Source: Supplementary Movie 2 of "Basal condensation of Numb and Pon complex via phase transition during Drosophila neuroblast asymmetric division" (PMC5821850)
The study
Numb and its partner Pon gather on one side of dividing fly neural stem cells. The authors study how the PTB domain of Numb binds repeated A and B motifs in the N-terminal part of Pon, and how mixtures of the two purified proteins behave.

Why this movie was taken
It tests a shortened Pon fragment, A1B2, which lacks the third pair of motifs present in A1B3. There are no cells: equal volumes of purified Numb PTB (300 µM) and Pon A1B2 (100 µM), made in bacteria, were mixed and put in a thin chamber between slide and coverslip. Single panel, grey, unlabelled transmitted light (DIC according to the methods); shading shows optical relief, not a marker. Filming began about 2 min after mixing. The printed clock runs from 00:00:00 to 00:10:00; its format is not stated, but read as h:min:s this is 10 min. No scale is given.

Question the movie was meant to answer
What does the mixture of Numb PTB and this Pon fragment look like under the microscope, and does it change over time?

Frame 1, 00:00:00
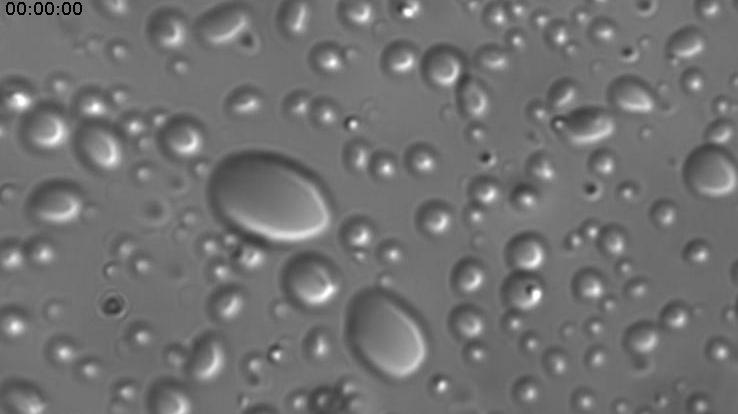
The system is a two-protein mixture that has separated into dense, probably protein-rich droplets in a more dilute solution. In dividing fly neuroblasts, Numb and its adaptor Pon concentrate at the basal cortex and are inherited by one daughter. Here membrane, kinases and other cortical proteins are absent, so any assembly must come from the purified proteins in buffer. The Numb PTB domain binds Pon's A and B motifs. If PTB domains can join motifs on different Pon chains, repeated motifs would build a loose network that condenses. A1B2 keeps two motif pairs, so the experiment asks whether this reduced valency still supports condensation, and whether the product flows like a liquid.

About two minutes after mixing, condensation is already well under way: smooth-edged bodies of many sizes fill the field, most of them round, as surface tension would make a fluid, and unlike ragged aggregates. The two largest are oval with broad, even interiors, probably because they have spread on the glass or recently merged and not yet relaxed. Several neighbours touch or nearly touch without visibly joining, though some may lie at different heights. One frame cannot prove fluidity; fusion followed by rounding would. DIC also cannot show how much Numb or Pon each droplet contains.

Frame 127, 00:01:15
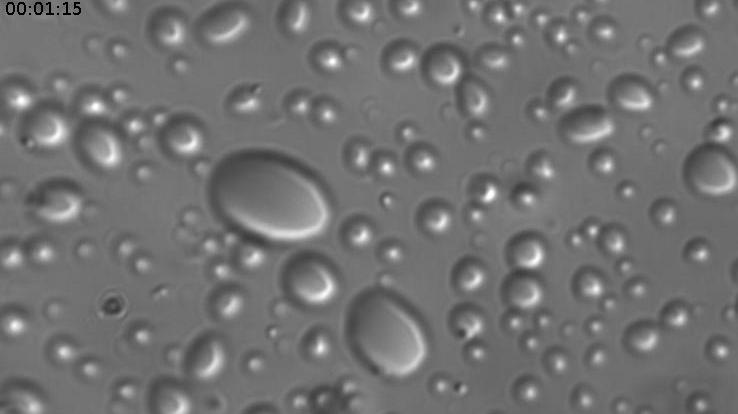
The condensate now behaves as two populations that exchange material: droplets held on the glass, and small ones still suspended above it or drifting past. The large droplets keep their places and outlines for 75 seconds, while crisp, dark-edged small ones turn up in new positions from moment to moment, many crossing settled droplets without joining them. At least five small droplets land in open gaps, the clearest near the centre at about 25 to 30 seconds; there it stays and takes on the softer relief of its settled neighbours, probably because it spreads on the glass. The number of settled droplets can therefore rise by deposition, without new condensation.

Two arrivals are captured instead. One meets a small settled droplet just left of the lower oval at about 10 seconds and is gone by about 17 seconds; another meets an elongated droplet in the upper right at about 37 seconds and is absorbed within about five seconds. Neither reappears beyond its host, and each host is left visibly larger, so droplet material can flow together. This is first evidence of a liquid.

Touching settled pairs nevertheless stay separate, and the two big ovals have not rounded, so I favour pinning by the glass over recent merging as the reason for their shape.

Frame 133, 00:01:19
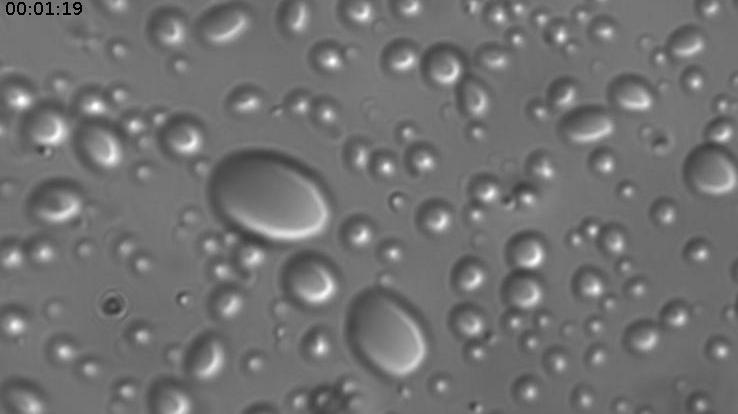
The suspended droplets are being carried along by a weak flow while the settled condensate stays put. Over these four seconds several small droplets, well apart from one another, shift mostly the same way but by unequal amounts, suggesting drift through the chamber with Brownian jitter on top. The slower ones are probably nearer the glass, where flow is weaker.

One droplet crosses a settled oval on the left from edge to edge, and by the end the oval has its former outline and only a faint trace remains at its far rim. Another skirts the rim of a round neighbour and stays distinct. The simplest reading is that the crossing droplet passed above the oval, so its failure to merge says little about whether the condensate is liquid. Direct contact with slow coalescence is less likely but not excluded. No settled droplet visibly grows, fuses or rounds up.

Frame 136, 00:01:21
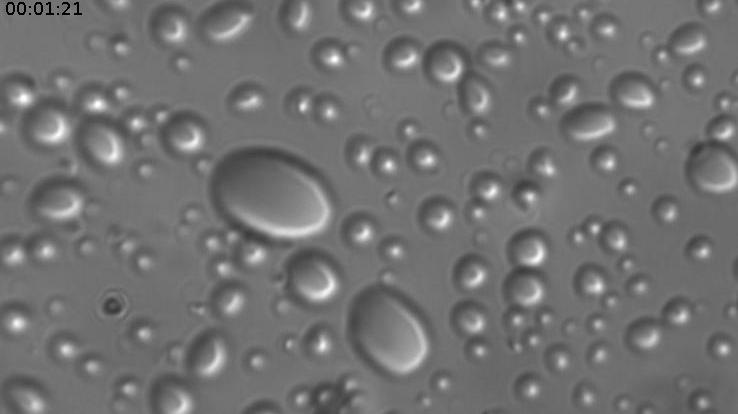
Droplet transport still outpaces any change in the settled condensate: over these two seconds suspended droplets travel while the settled ones keep their sizes and shapes. Most movers continue in the common direction, including one that leaves a settled droplet's edge at the left and heads toward the oval below it. Near the centre, however, a small droplet moves slightly the other way and becomes fainter, probably through Brownian motion that also shifts it in depth. The flow is therefore weak enough for random motion to override it locally.

Right of centre, a suspended droplet drifts onto a round settled one, and by the end the two can hardly be told apart. This could be the start of fusion, as in the two earlier captures, but passage above it looks the same so far; the droplet reappearing on the far side would rule fusion out. No settled pair has joined, so coalescence so far is limited to suspended droplets merging into settled ones.

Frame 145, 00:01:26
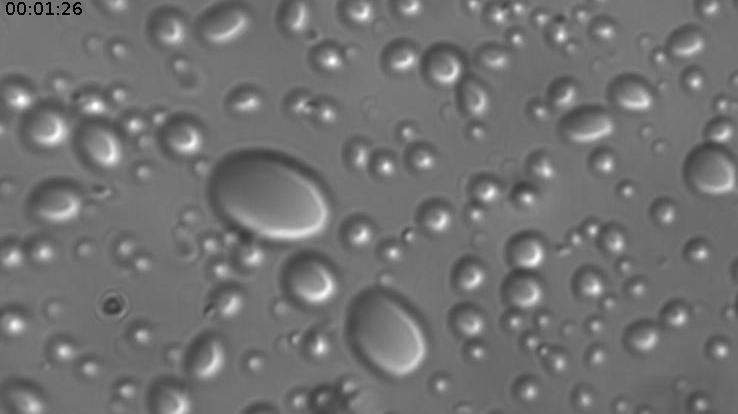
The suspended droplets are still travelling over the settled condensate without being captured. Right of centre, a small droplet emerges from the far side of the round one where the previous droplet had vanished, then crosses the edge of the next settled droplet and is free beyond it by the end. If it is the same droplet, as its path suggests, that encounter was not fusion. At the left, the droplet I was following skirts the upper rim of the oval and comes away intact within about four seconds, leaving the oval's outline unchanged.

Such clean separation fits passage at a different height. Brief contact without merging, for instance if a film of dilute solution between the two drains slowly, remains possible. Near the centre a droplet moves steadily with the common drift, so flow still dominates over several seconds. The settled droplets neither grow, join nor round up, so these crossings do not test whether the Numb–Pon condensate is liquid.

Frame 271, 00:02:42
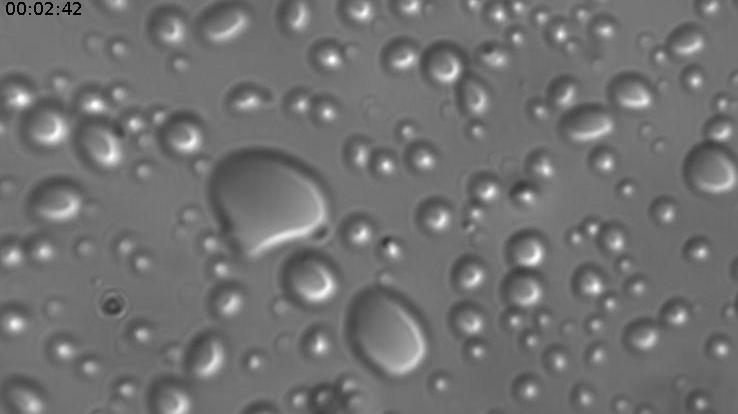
The settled condensate now shows liquid-like coalescence: the largest oval fuses with a small settled droplet beside its lower-left rim. Within about three seconds of the last note a narrow neck joins them, and over the next minute it broadens into a wedge as the concave flanks fill. A second small droplet in the angle beside the neck disappears between about 02:06 and 02:12, probably absorbed too.

Right of centre, a suspended droplet is captured at about 02:15. It joins a small settled droplet into a short capsule, which rounds within about three seconds into one larger body that stays. Surface tension can therefore reshape a small body quickly, which requires the Numb–Pon contacts to break and re-form fast enough for the network to flow.

At the large oval, by contrast, the drawn-out tip stays near the absorbed droplet's far edge, as if its contact line is stuck to the glass. Its larger size also slows relaxation, but adhesion probably accounts for much of the delay.

The ovals could thus have arisen by fusion, then been held out of round by the glass. Most other settled droplets, including close pairs, remain separate, so proximity alone does not ensure fusion.

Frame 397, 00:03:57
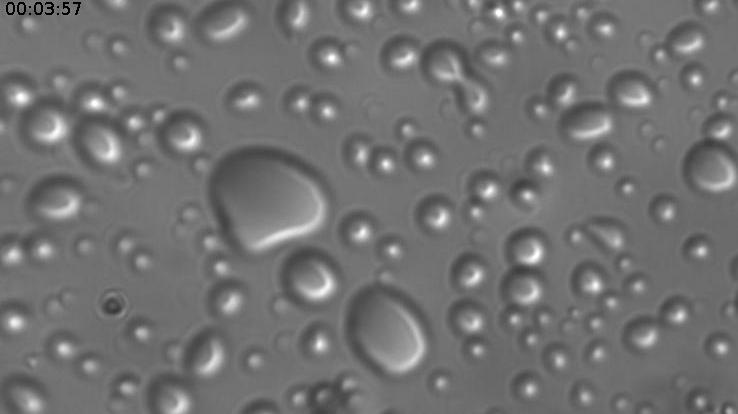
Coalescence recurs among the settled droplets, so the Numb–Pon A1B2 condensate's liquid-like behaviour does not rest on one event. Right of centre, the gap between a small droplet and its larger neighbour begins to fill at about 03:03, and by about 03:20 the two form a wedge. It remains one about 40 seconds later, its tip near the small droplet's former position. Near the top, a pair that had sat in apparent contact without merging starts to bridge at about 03:47 and has a narrow neck by 03:57.

Joining is therefore quick once it starts, but for settled neighbours the wait before it is long. The slow step is probably draining and breaking the last film of dilute solution between droplets; surface tension then pulls the bridge open.

Rounding is much slower here than in the small captured pair, probably because the glass holds the droplet edges, although size and viscosity may contribute. The largest droplet's pointed end has become blunter and its concave flank straighter, so its contact line creeps rather than being fully stuck. Most neighbours remain separate. Suspended droplets still pass over them, and at least two more small droplets land in gaps along the upper part of the field.

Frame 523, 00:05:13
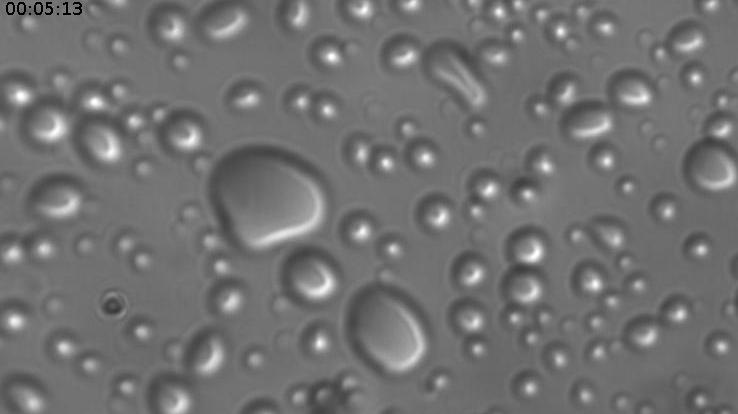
The bridged Numb–Pon pair near the top now flows into a single body, completing the joining that had only begun. The narrow neck thickens within about 12 seconds and much of its waist is gone by about 04:22; over the next 50 seconds the flanks straighten more slowly, leaving an elongated, nearly straight-sided droplet. Its two ends scarcely approach each other, so protein-rich material has filled the neck while the glass probably still holds the ends. The slowing also fits surface tension, whose pull weakens as the sharply curved neck fills.

The wedge right of centre helps separate adhesion from solidification: its pointed corner retracts and its outline becomes rounder, so that edge can still move. The largest droplet's lower flank changes only slightly. Relaxation over tens of seconds to minutes suggests a viscous liquid with sticky edges rather than a set gel, though these shapes cannot give a viscosity.

I see no new fusion between settled droplets, and most close neighbours remain separate, so coalescence is still infrequent.

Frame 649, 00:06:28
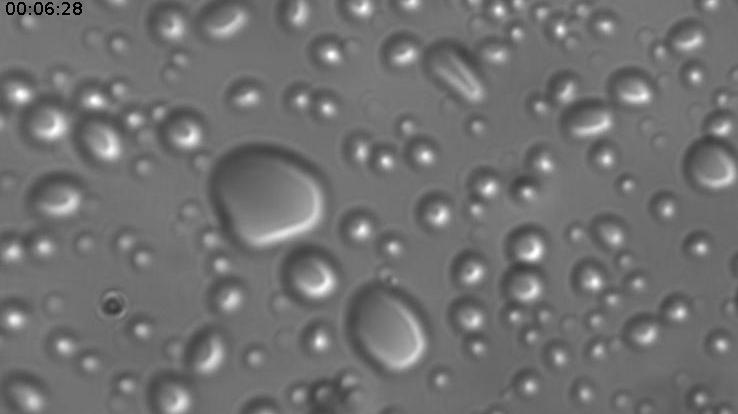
The settled Numb–Pon condensate is now mostly relaxing slowly, with no new fusion visible between settled droplets. The fused droplet right of centre draws in its pointed corner gradually over 75 seconds, leaving a more compact, nearly rounded body that pulls away slightly from its small neighbour. The fused pair near the top also begins to shorten: its lower end retreats steadily and its length falls by about 7%, while its flanks straighten. Surface tension is still moving material and edges on the glass more than two minutes after both fusions, which argues against the network having set.

The largest droplet's lower flank hardly changes. Because all three bodies sit in the same mixture, their unequal relaxation probably reflects local sticking to the glass as well as droplet size.

A faint droplet appears in a gap at the upper left at about 05:36 and is still there at the end, probably newly landed; another settles in the upper right a few seconds later. A suspended droplet crosses the largest one from edge to edge at about 06:03 to 06:08 and then passes over the droplet below it, leaving both outlines unchanged, so passage overhead remains the simplest reading.

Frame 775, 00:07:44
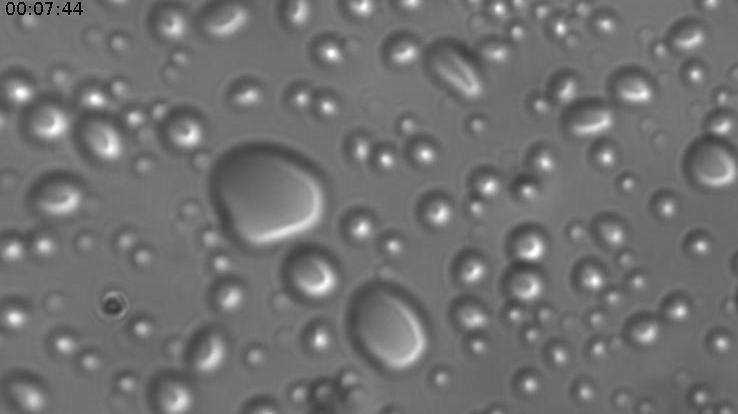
The Numb–Pon A1B2 condensate is quieter but still flowing. The fused body near the top shortens by another 7% or so over these 75 seconds, about the same pace as before, as its lower end keeps drawing back. The glass therefore slows this contact line without fixing it, and continued rounding more than three minutes after bridging suggests a viscous liquid, not a set gel. The fused droplet right of centre has little shape left to relax, and the largest droplet hardly changes.

No two long-settled droplets fuse, but one late arrival is captured: at about 07:13 a faint suspended droplet comes to rest beside a round droplet right of the lower oval, and over the next 20 to 30 seconds the two merge, leaving the host extended on that side. Droplets remain able to coalesce at this age.

Small droplets beside large ones persist. Many have lost some relief while their footprints widened slightly, probably because they are spreading on the glass rather than losing protein, though slight defocus could look similar. Any transfer through the dilute solution (Ostwald ripening) is too slow to see. Suspended droplets have almost disappeared: one leaves the upper rim of the lower oval, and only isolated others appear. Settling or drift out of view probably reduced their number, which leaves few fresh encounters.

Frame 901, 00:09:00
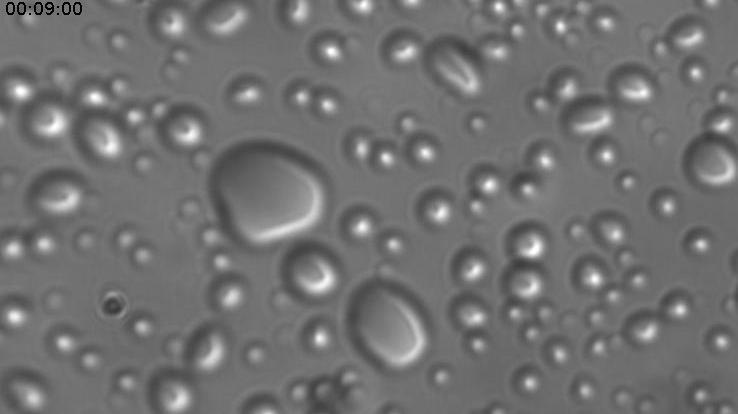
The Numb–Pon A1B2 condensate is now almost static: over these 75 seconds I see no fusion, new arrival or loss among the settled droplets, and hardly any suspended droplets pass over them. The exception is the fused body near the top, whose lower end still draws back, shortening it by about 4%, more slowly than in the previous interval. This is real movement of the droplet's edge, since its settled neighbours stay in place around it. The largest droplet keeps its blunt corner.

The quiet elsewhere therefore does not show that the network has hardened. Droplets fixed to the glass cannot diffuse into one another, and the flow that carried suspended droplets now brings few new ones. The touching pair right of centre remains two bodies, so a film between them or a height difference probably still prevents joining. The slowing shape change fits a surface-tension pull that weakens as the body rounds; gradual stiffening could also contribute, and fluorescence recovery after bleaching would test whether the proteins still exchange. The small droplets' persistence shows that the dense phase remains stable against dissolution on this timescale.

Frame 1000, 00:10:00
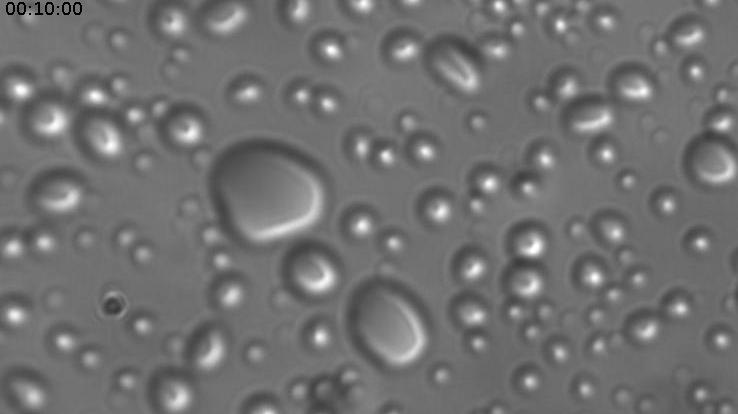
The Numb–Pon A1B2 condensate changes little over this last minute: no settled droplet fuses, lands or disappears. The fused body near the top stays elongated but is still shortening, by about 3%, so its rounding has slowed without stopping; the glass probably holds its edges back. At least one small suspended droplet drifts from the top of the field down past the settled ones during the last 40 seconds without being captured, so the flow persists but carries very few droplets.

Over the ten minutes, the mixture behaves as a viscous liquid that wets the glass: settled neighbours fused a few times early on, some suspended droplets landed or were absorbed, and then the system ran short of mobile droplets and new contacts. The top body has shortened by over a fifth since it bridged. Two motif pairs therefore suffice for condensation at roughly 150 µM PTB and 50 µM A1B2 after mixing. Cross-linking of Pon chains by PTB is the probable basis; this movie lacks single-protein controls, but in other work recombinant Numb PTB or Pon alone stayed homogeneous in the same buffer [PMC8508713]. Nor can it show what losing the third pair costs, which needs A1B3 under matched conditions, ideally across concentrations.

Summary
Purified Numb PTB and Pon A1B2 separate into dense, probably protein-rich droplets within a dilute solution. PTB domains probably link motifs on different Pon chains into a network whose contacts keep breaking and re-forming, so it flows.

Condensation was already well advanced at 00:00, about two minutes after mixing. By 01:15 at least five small suspended droplets had landed on the glass and two had been absorbed by settled droplets (by about 00:17 and 00:42), while many others drifted past unmerged. The largest droplet fused with a small neighbour from about 01:29, and its neck widened until 02:42. A captured droplet and its host rounded within about three seconds near 02:15. A second settled fusion followed right of centre (03:03–03:20). Near the top, a long-touching pair bridged at about 03:47 and became one elongated body by 05:13.

Surface tension then reshaped the fused droplets slowly and unequally, probably because the glass held their edges. The droplet right of centre was nearly round by 06:28. The body near the top shortened by over a fifth in all, more and more slowly after 07:44 but still measurably up to about 09:50. Suspended droplets thinned out and were rare after about 06:30; one more was absorbed at 07:13–07:40.

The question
The movie answers this clearly for appearance and partly for material state. The mixture forms many smooth, mostly round droplets of varied size (00:00, 01:21), so Pon without its third motif pair still condenses with PTB at about 150 µM PTB and 50 µM A1B2. It does change: settled droplets fuse in three places (from 01:29, 03:03 and 03:47), at least four suspended droplets are absorbed (00:17, 00:42, 02:15, 07:13), and the fused bodies partly round up, as a viscous liquid would. By 10:00 the field is almost static, though one body is still relaxing.

The movie does not show how condensation began, what each droplet contains, or whether both proteins are required; in other work PTB or Pon alone stayed homogeneous [PMC8508713]. It cannot say whether A1B2 condenses less readily than A1B3: the companion A1B3 movie also shows fusing droplets, one far larger, but single fields with different contrast are not a matched comparison. Some late stiffening cannot be excluded.

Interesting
1. Some settled neighbours wait minutes before bridging and most never join, yet some suspended droplets merge within seconds of arriving. A draining film of dilute solution, surface charge, or fixed positions on the glass may delay settled pairs. The delay is certain, its cause a guess. Pushing droplets together with optical tweezers at different salt concentrations would test it.

2. Fused droplets round at very different rates: a small captured pair in about three seconds, one settled pair in about three minutes, another still incomplete after six. Adhesion to glass and size probably dominate, with moderate confidence, but stiffening could contribute. Comparing passivated with bare glass, and fluorescence recovery in young and old droplets, would separate these. If the condensate also wets membranes, that could matter for spreading at the basal cortex, but this is speculative.

3. Small droplets persist beside large ones for ten minutes. Many slowly lose relief while their footprints widen, which suggests spreading on glass rather than loss of protein, though defocus could mimic it. Protein transfer through the dilute phase may be slow, through low solubility or low interfacial tension. I am fairly sure of the persistence and unsure of the cause. Hours-long imaging with height measurement, and dilute-phase concentrations measured after centrifugation, would test this.

